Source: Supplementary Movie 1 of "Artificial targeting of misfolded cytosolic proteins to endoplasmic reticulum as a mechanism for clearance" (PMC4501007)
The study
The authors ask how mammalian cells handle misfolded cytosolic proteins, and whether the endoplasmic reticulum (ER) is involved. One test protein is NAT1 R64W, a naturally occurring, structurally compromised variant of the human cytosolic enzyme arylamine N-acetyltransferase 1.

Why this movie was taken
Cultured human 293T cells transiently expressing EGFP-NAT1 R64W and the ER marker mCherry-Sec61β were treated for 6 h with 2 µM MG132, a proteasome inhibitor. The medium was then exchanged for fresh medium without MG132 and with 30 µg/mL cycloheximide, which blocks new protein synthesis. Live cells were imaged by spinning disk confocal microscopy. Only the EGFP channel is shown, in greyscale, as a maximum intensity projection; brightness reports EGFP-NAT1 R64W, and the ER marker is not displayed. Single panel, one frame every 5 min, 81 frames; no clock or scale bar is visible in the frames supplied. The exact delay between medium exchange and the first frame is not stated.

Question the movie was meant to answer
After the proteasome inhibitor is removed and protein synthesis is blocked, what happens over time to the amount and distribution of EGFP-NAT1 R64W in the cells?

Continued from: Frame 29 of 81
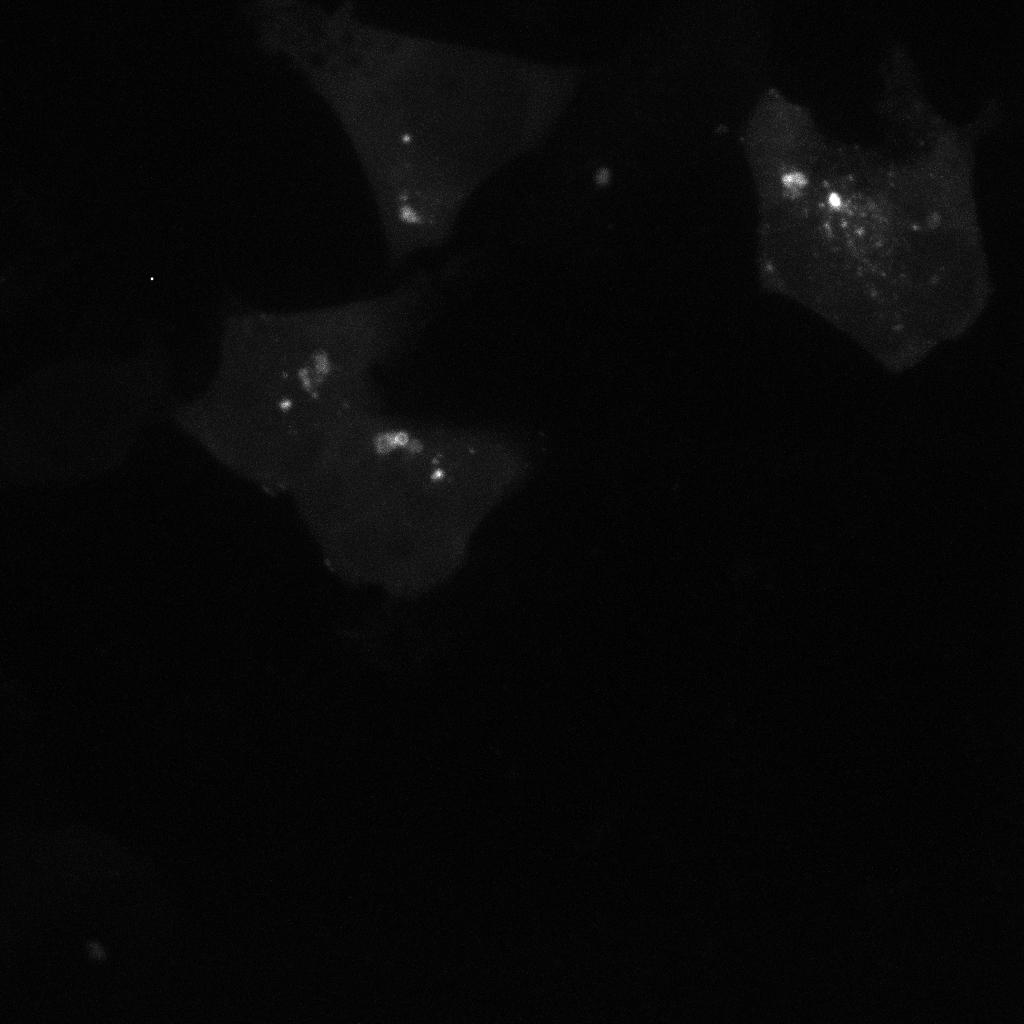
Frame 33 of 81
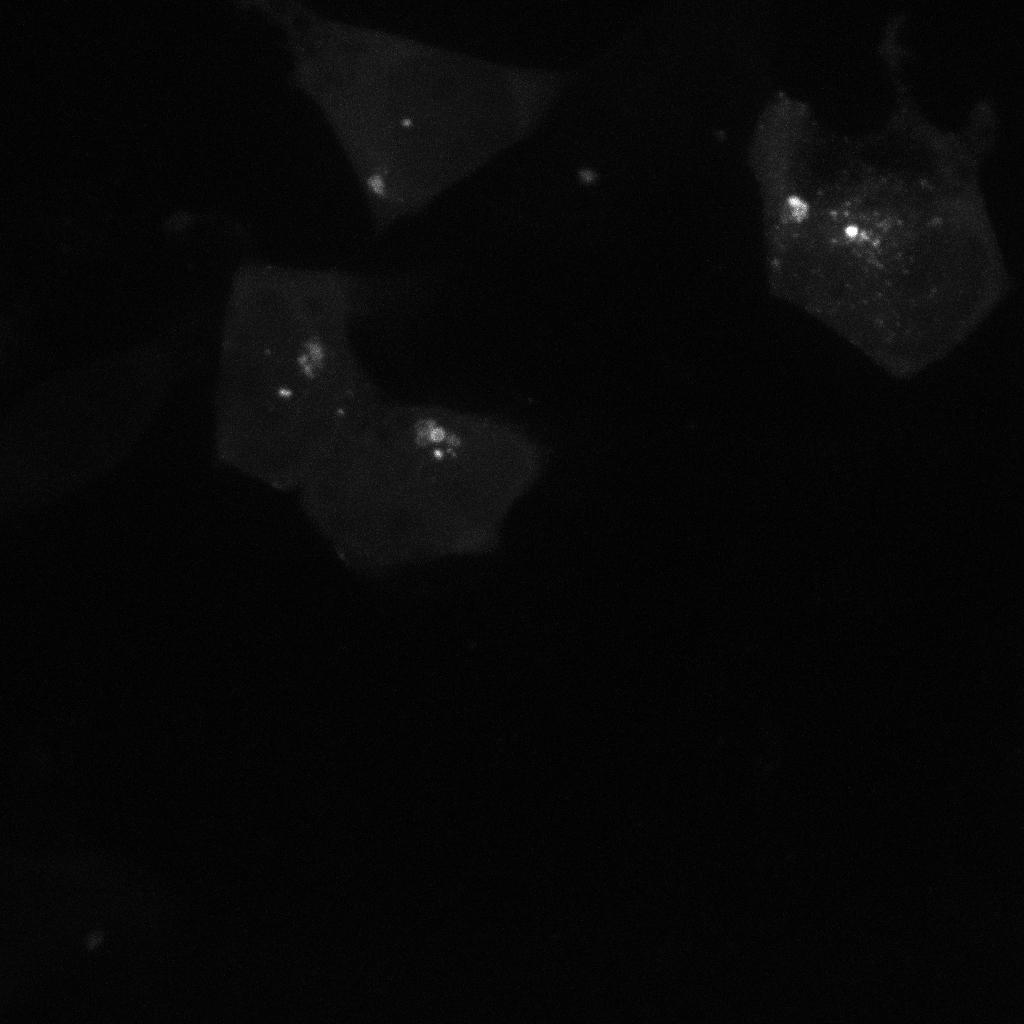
At 160 minutes, the topmost cell is drawing down stored NAT1 R64W fast, losing about 40% of its remaining concentrated pool in 20 minutes. The fine particles beside its inclusion disappear, and both inclusion and focus look smaller and fainter as the inclusion shifts to the cell margin. Its diffuse pool holds, which argues against bleaching or a general loss of focus. Loss of loose material first would suit disaggregation feeding recovering proteasomes, with compaction a lesser possibility.

In the lower cell, cluster and focus close their gap over about 20 minutes until they nearly touch, while the row of units folds around a bright ringed one. Its concentrated pool keeps shrinking, to about half the starting level. The cell extends and withdraws a process meanwhile, so contraction may contribute to the approach, and contact does not show fusion.

In the right-hand cell, the focus moves away from the upper deposit and back among the puncta, many now gathered close around it. My earlier objection to a microtubule convergence point therefore loses force, though this channel cannot test it. Its stores have barely fallen, so clearance runs hours apart in neighbouring cells. The diffuse pool is about a quarter below the start in the paired cells.

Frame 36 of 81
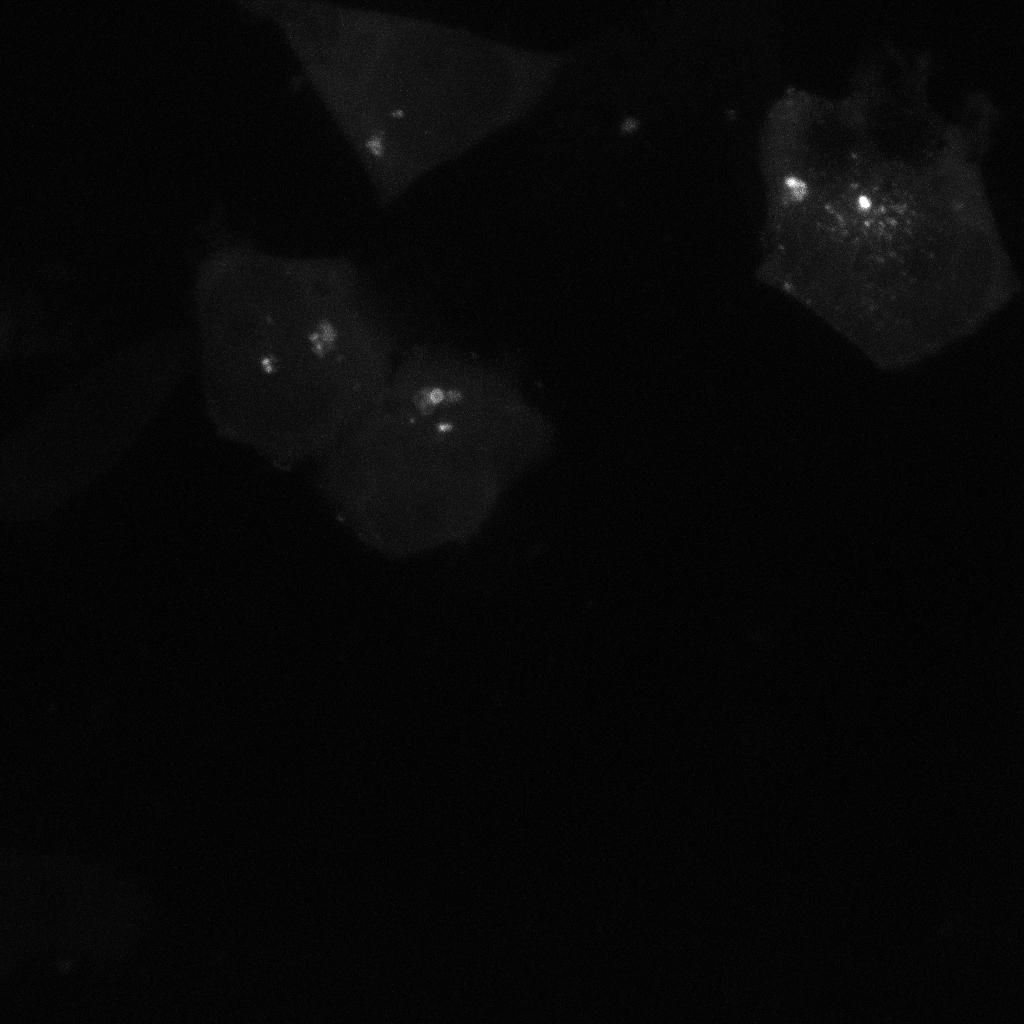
By 175 minutes the paired cells are pulling their stored NAT1 R64W apart again while about half of it is gone. In the lower cell, the focus that nearly touched the cluster separates steadily over 15 minutes as the cell pulls back from its neighbour and spreads a thin, dim margin on the cluster side. The earlier contact was therefore not fusion. The bright ringed unit keeps its shape, flanked by dimmer lobes, while the fine particles beside the focus become hard to find. They may have been cleared, joined a deposit or left focus. The upper cell's gap also widens as it spreads, and its focus resolves into two parts, so even compact foci may be composite.

The topmost cell's focus fades further, and its inclusion looks looser and lobed. Its concentrated pool loses another third, to under a fifth of the start, so drawdown there is now clear.

In the right-hand cell, the still-intense focus shifts back and forth while the puncta persist around and below it, some in short strings that suggest tracks. The diffuse pool is now about 30% lower in the paired cells, partly perhaps because they have spread thinner, and almost unchanged in the topmost.

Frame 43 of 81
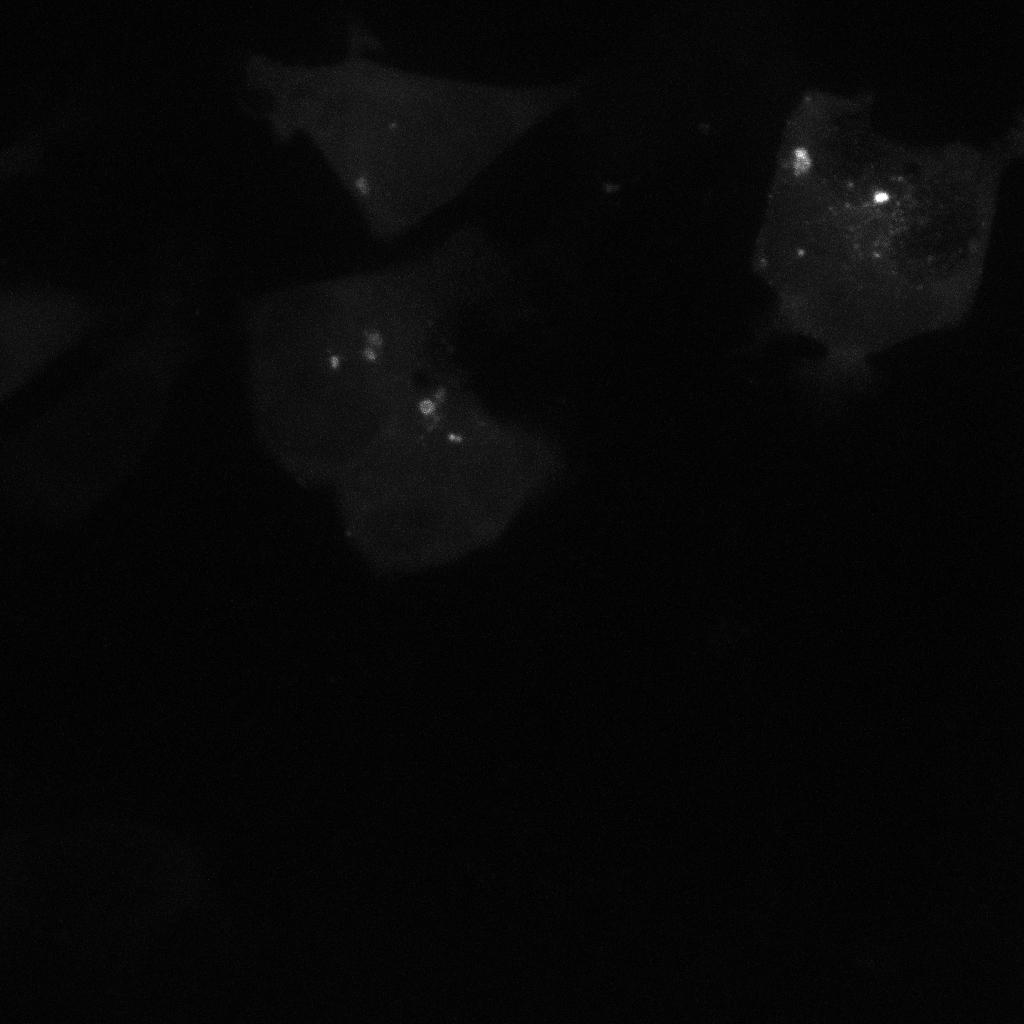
By 210 minutes, all four cells are drawing down stored NAT1 R64W. About a tenth of the topmost cell's concentrated pool is left, under a third of the paired cells', and the right-hand cell now joins them with about two-thirds remaining. In the topmost cell the focus has shrunk to a faint point and the inclusion stays small. The upper adjoining cell's many-lobed cluster is reduced to two small lobes, and the compact foci of both paired cells look dimmer. The diffuse pool has not fallen comparably. Bleaching alone should dim both pools, so the inclusions are probably releasing protein, perhaps through chaperone disaggregation feeding recovered proteasomes, though compaction could contribute.

Loss remains uneven. In the lower cell, the bright ringed unit persists while its flanking lobes weaken and swing round it. In the right-hand cell, the puncta become finer and fainter over the last 20 minutes. Its main focus keeps a core too bright for the display to register loss, but the bright area is only about half what it was at 80 minutes. That cell also draws in its pointed lower end and extends a new process, so flattening may hide some puncta. The upper adjoining cell's focus nears the cluster and then backs away, again without merging.

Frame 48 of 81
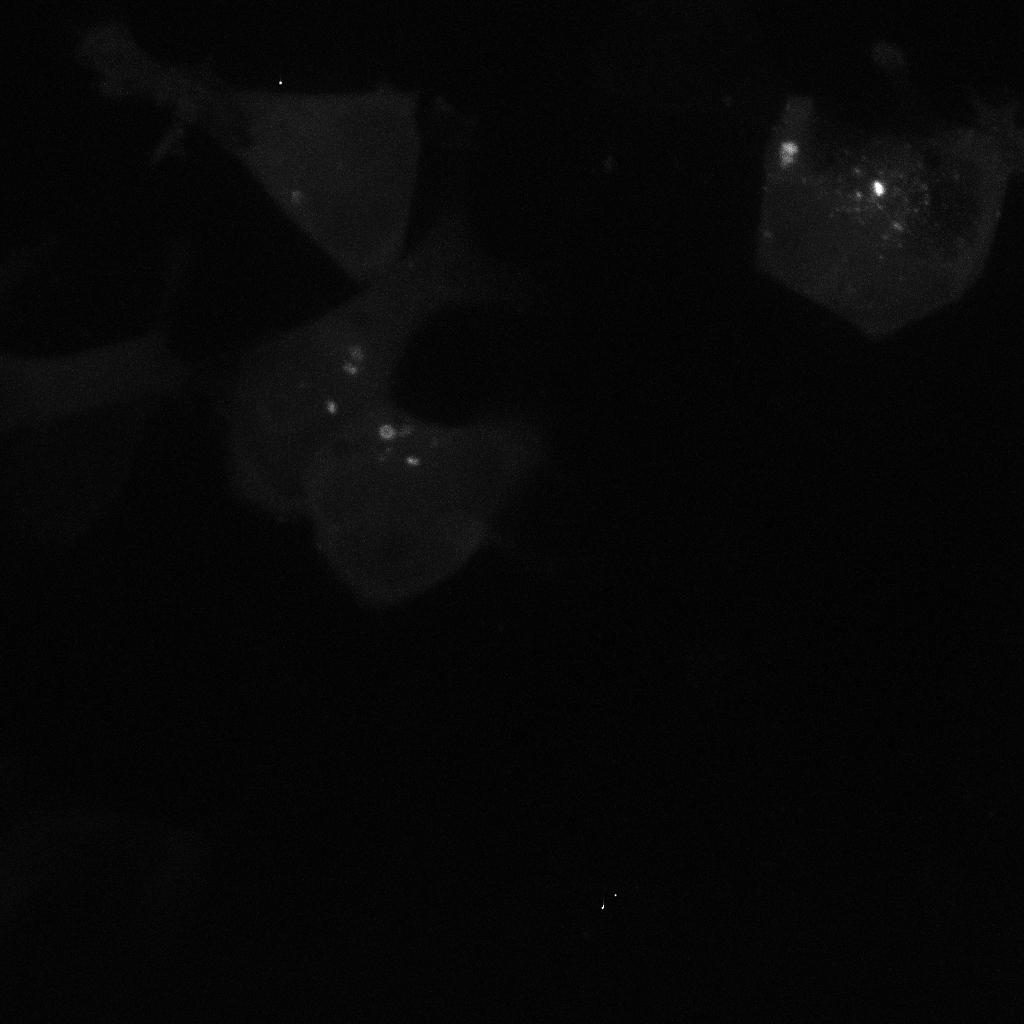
By 235 minutes, the topmost cell has nearly emptied its visible stores of NAT1 R64W, with about 5% of the concentrated signal left. Its focus sinks almost into the diffuse background, and its inclusion fades over 25 minutes to a small, weak spot, while the surrounding diffuse signal changes little. Bleaching alone should not produce that contrast. Disaggregation that feeds recovered proteasomes remains the likeliest route, although release of soluble protein could also help sustain the diffuse pool. The cell meanwhile retracts one pointed end and extends a long process at the other, so it remains motile.

The paired cells hold about a fifth to a quarter of their original load. In the lower one, the ringed unit keeps its hollow profile and its flanking lobes stay faint. In the upper one, the elongated focus turns and moves away from the two dim lobes, again as an independent body.

The right-hand cell withdraws its lower process, and its stores fall quickly: the upper deposit and the field of puncta each lose roughly a quarter to a third of their signal in 25 minutes. The remaining puncta are still distinct around the intense focus, so this is loss of material rather than blurring.

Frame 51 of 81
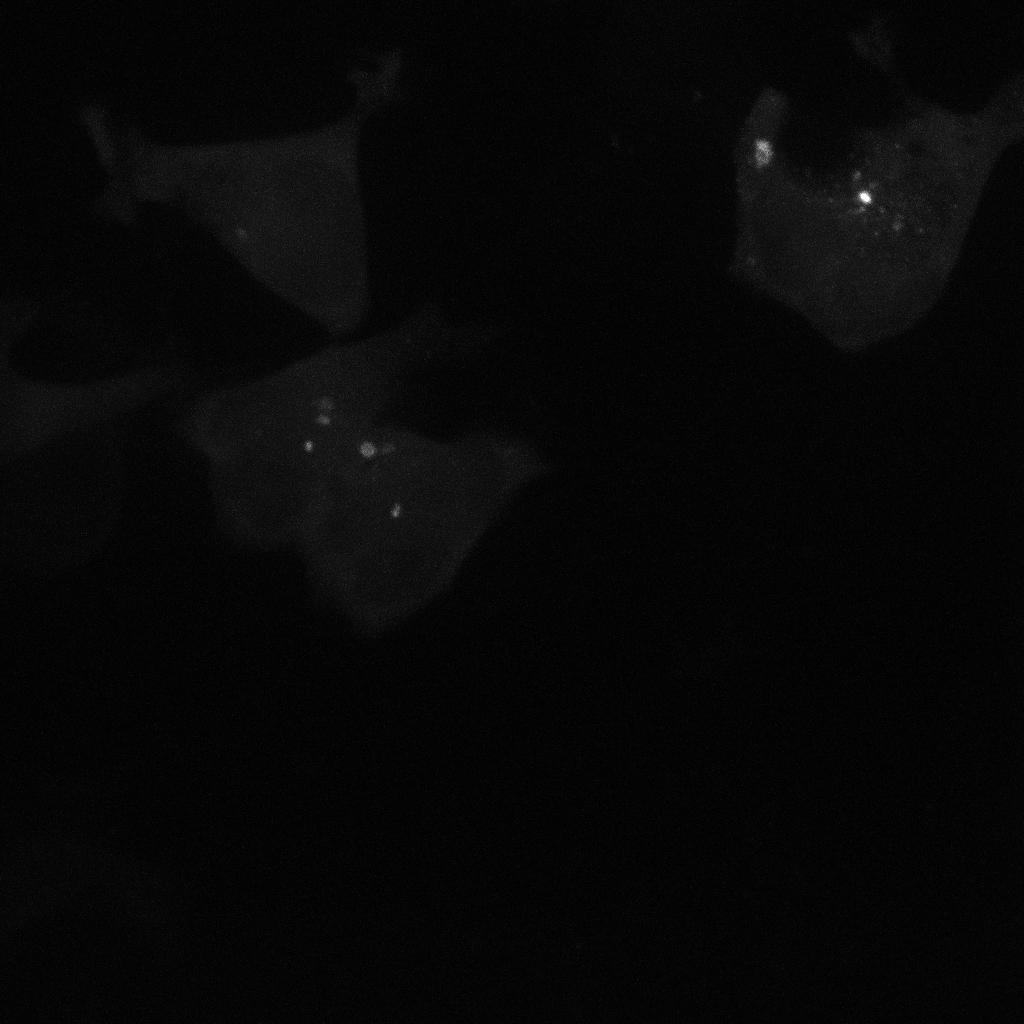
At 250 minutes the cells are still drawing down their inclusions unevenly. In the topmost cell the last inclusion dims over 15 minutes to a barely visible spot, while the diffuse NAT1 R64W around it holds and the cell puts out a new process from its upper corner. That continues the selective loss from the concentrated pool in a cell that is still active.

In the lower adjoining cell the focus moves sharply away from the ringed unit, mostly within one five-minute step, and briefly shows two parts, so it too may be composite. The fine particles near the ringed unit fade, while the unit itself stays bright. Its dark centre becomes harder to see, perhaps because it has turned or filled in. In the upper adjoining cell the two lobes dim slightly and the focus moves nearer.

The right-hand cell's puncta become sparser, losing almost another third of their signal, so their clearance is now sustained over more than 50 minutes. Its upper deposit changes little in this interval. Its main focus keeps an intense core, but its total signal is less than half the early value, so it too is being drawn down behind that bright core.

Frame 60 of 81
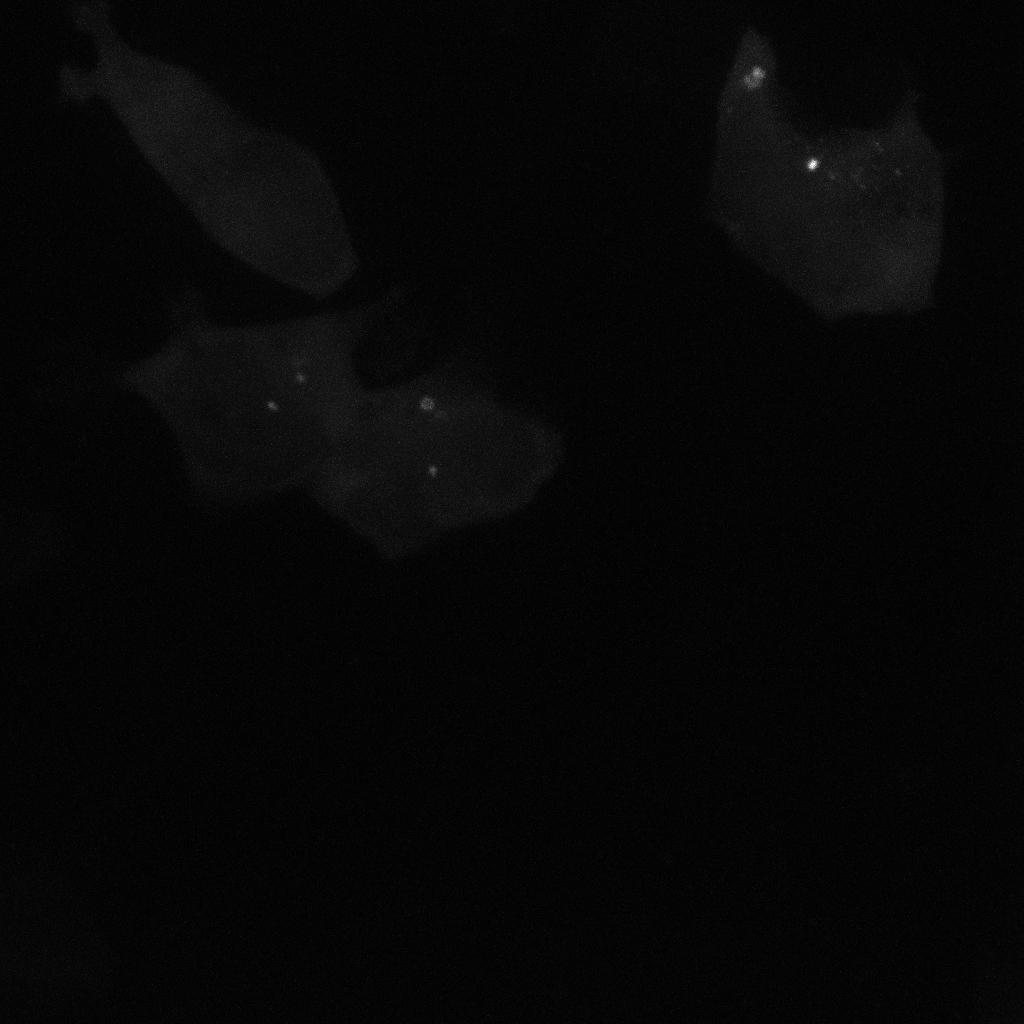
At 295 minutes the topmost cell has emptied its last visible inclusion of NAT1 R64W. The remaining spot fades over about 20 minutes and does not return, while the diffuse pool persists. The cell also abruptly lets go of one corner and becomes spindle-shaped, so thickening could help keep its diffuse signal up, but the selective loss of inclusions began well before that.

The paired cells follow more slowly, with about a tenth of their concentrated pools left. In the upper one, two lobes dwindle to one small spot with a faint remnant. In the lower one, the ringed unit loses about a third of its signal at constant diameter and its dark centre is clear again, so it had not filled in. Its material may be thinning within a stable shell, which would suit gradual extraction by chaperones feeding proteasomes. Both foci are also dimmer.

In the right-hand cell the puncta lose half their remaining signal, and the intense focus also loses nearly half of its own, so even this compact store is not fixed. The focus moves to the edge of the puncta, again weakening my convergence-point idea, and the lobed upper deposit travels with the extending cell tip.

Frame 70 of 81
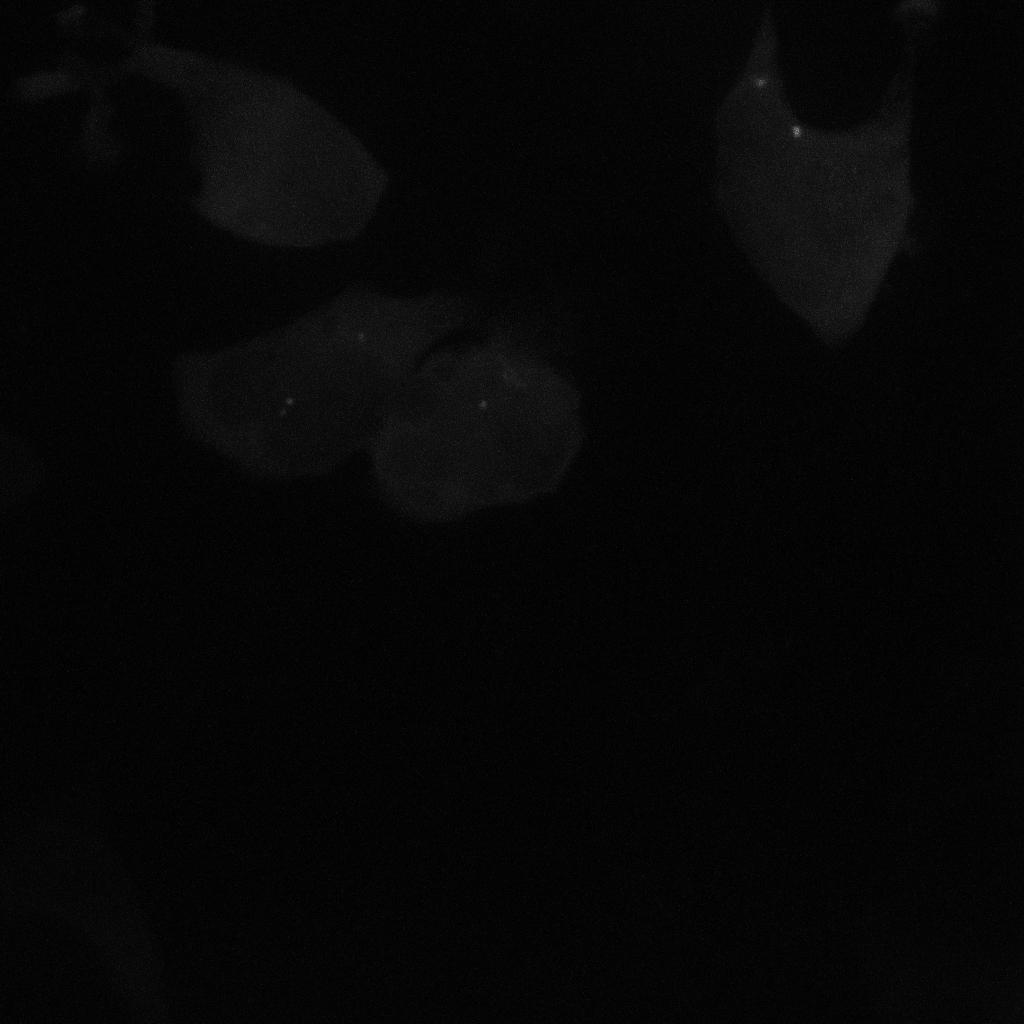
By 345 minutes all four cells have drawn down nearly all of their concentrated NAT1 R64W. In the lower adjoining cell the ringed unit fades over about 50 minutes to a faint patch, losing about three-quarters of its signal while keeping nearly the same diameter as long as its outline lasts. This strengthens the idea that material is extracted from a persisting shell, perhaps by chaperones feeding proteasomes. Its focus is also weaker. The upper cell's last cluster remnant dwindles to a faint point. Its focus alternates between one spot and two, so it is probably a pair of small bodies that turn or loosely separate as they empty.

In the right-hand cell the puncta disappear within roughly the first half hour, the upper deposit shrinks to a dim spot, and the main focus drops to about a third of its signal at the start of this interval. That focus was slow to clear rather than permanent.

The diffuse pool falls much less, so bleaching alone is unlikely. Some may be better-folded, longer-lived protein. The topmost cell stays inclusion-free as it contracts abruptly and then extends branching processes.

